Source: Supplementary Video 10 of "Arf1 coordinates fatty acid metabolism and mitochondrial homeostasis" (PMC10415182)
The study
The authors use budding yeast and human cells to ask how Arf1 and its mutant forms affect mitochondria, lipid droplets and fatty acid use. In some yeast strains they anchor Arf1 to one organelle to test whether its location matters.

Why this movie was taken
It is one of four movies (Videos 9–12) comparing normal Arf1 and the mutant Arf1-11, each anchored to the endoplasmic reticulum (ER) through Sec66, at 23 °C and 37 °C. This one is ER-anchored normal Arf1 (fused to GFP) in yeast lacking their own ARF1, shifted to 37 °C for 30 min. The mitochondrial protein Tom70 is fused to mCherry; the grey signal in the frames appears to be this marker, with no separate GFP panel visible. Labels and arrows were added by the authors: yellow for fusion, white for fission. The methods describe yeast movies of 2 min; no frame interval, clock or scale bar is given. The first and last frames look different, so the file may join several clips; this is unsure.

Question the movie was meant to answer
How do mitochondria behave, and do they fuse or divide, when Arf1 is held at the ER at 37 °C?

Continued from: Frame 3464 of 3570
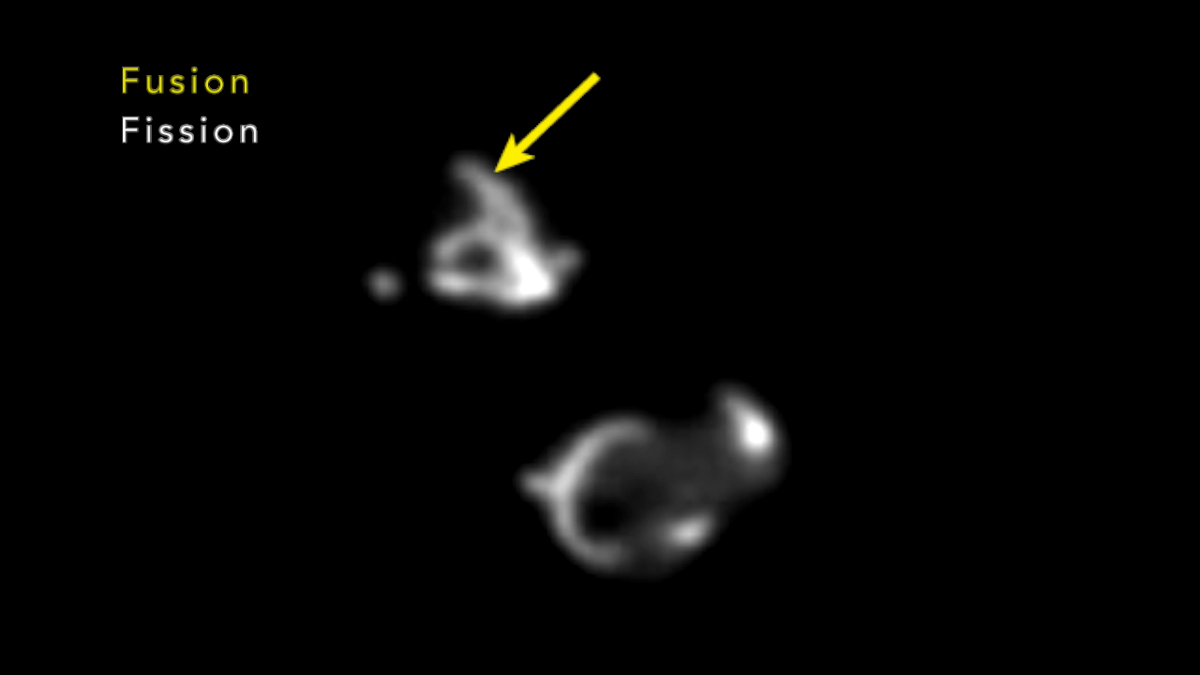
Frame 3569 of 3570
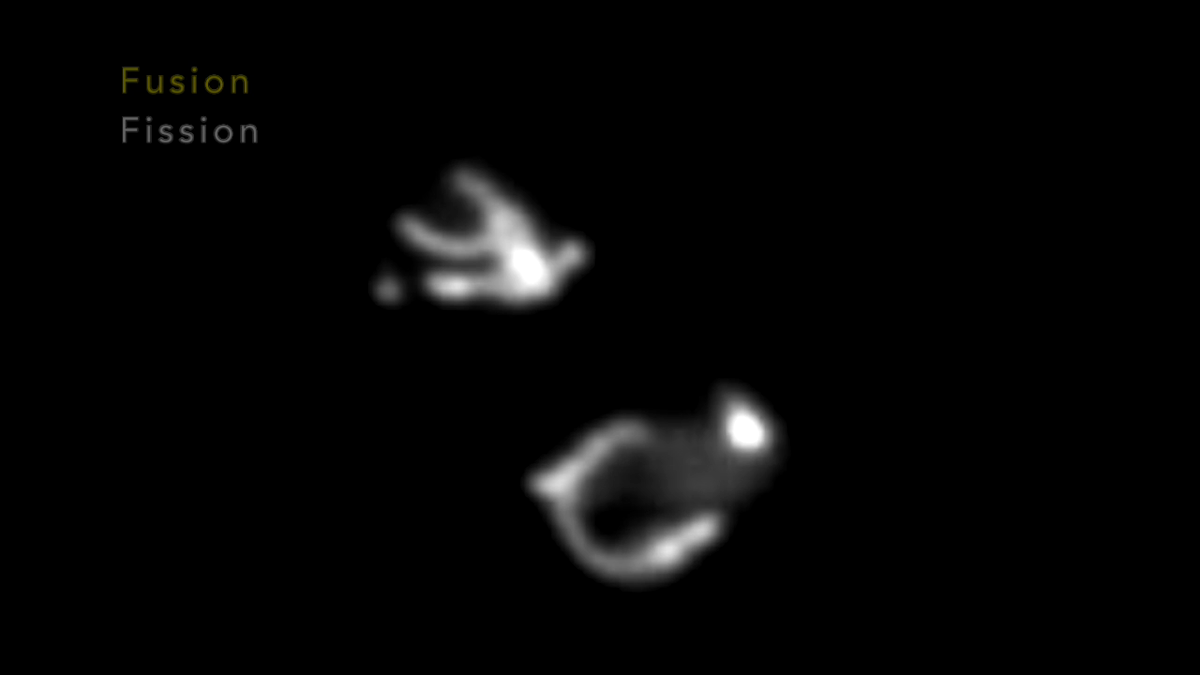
The newly joined mitochondrion stays part of its tubule until the recording ends: Tom70 runs unbroken through the marked fusion site while the network around it rearranges, which strengthens the case for a real, probably Fzo1-driven join. The loop below it, by contrast, was probably only a fold. Its two tips part slightly, meet again, and then the upper branch swings away fairly quickly as an intact prong, so no cut by Dnm1 is needed. The other small round mitochondrion remains separate.

In the ring, the gap left by the marked fission closes again early and stays closed, repeating the apparent rejoining from the first pass. Rapid re-fusion or overlapping ends both remain possible, so this is the weaker of the two marked fissions.

Overall, mitochondria with normal Arf1 held at the ER stay tubular and mobile at 37 °C, and both join and divide. Whether Arf1 controls that balance needs the Arf1-11 and 23 °C movies.

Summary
Budding yeast mitochondria form cortical tubules. From other work, Fzo1 and Mgm1 fuse them and Dnm1 cuts them. Here Tom70, on the outer membrane, shows them staying tubular and mobile with normal Arf1 held at the ER. The file gives no clock, so times are frame numbers. It joins three recordings, each shown twice, so replays add no events.

In the first (about 265–776, replay 783–1301), a hooked tubule's free end bridges to a short mitochondrion by about 553 and stays joined; its neck then parts abruptly from a small ring (607–643), unmarked. In the second (1399–1910, replay 1917–2435), a fusion arrow points at a basal strand beside the ring's thick corner, and the outer tubule thins and breaks between 1831 and 1843. In the third (2533–3044, replay 3051–3569), a small round mitochondrion joins a tubule tip (about 2821, replay 3343) and remains part of it. A neighbouring ring separates at its marked fission site by 2845, then appears to rejoin by 2977. Bending and folding continue throughout, probably driven largely by actin.

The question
The movie answers this partly. With Arf1 held at the ER at 37 °C, mitochondria remain tubular and mobile, and both fuse and divide. The authors mark three fusions and two fissions. The best-supported events are the fusions in the first and third recordings, where partners stay connected afterwards, and the fission at 1831–1843, where the gap persists and the site had dimmed more than bleaching explains. The fusion near the corner is the least certain: its strands were already linked at the start, and the arrow does not point clearly at one contact. The third recording's fission is weaker because its gap closes. Selected clips give no rates, and Tom70 cannot show inner-membrane fusion. Videos 9, 11 and 12 also mark both fusion and fission in tubular mitochondria, so the presence of both does not separate normal Arf1 from Arf1-11, or 23 °C from 37 °C; only rates could.

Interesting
First, the third recording's ring separates and then looks continuous again (2797–2977). Freshly cut ends may re-fuse quickly, or they may only overlap; the site also begins with a faint gap, so I have low confidence in either. Matrix photoactivation and fast three-dimensional imaging, with and without Fzo1, would separate these.

Second, the first recording's tubule appears to be cut from the ring at one end just after fusing at the other (553–643). In human cells, fission and fusion machineries meet at shared ER contact nodes [PMC9725753], but here the two sites are at different places on one tubule, so a link would have to act along it, for example through pull. I am fairly sure of the order, less sure of the cut, and one example could be chance. Imaging ER, Dnm1 and Fzo1 together over many events would test it.

Third, contact often fails to last: the first recording's prongs meet and reopen (433–776), and the third's branch tips meet and part repeatedly (2533–3044), while one round mitochondrion stays separate throughout. Tethering, membrane potential or fusion factors may limit joining; I am moderately sure of the transient contacts, not the cause. Fzo1 imaging with a membrane-potential dye could test this.

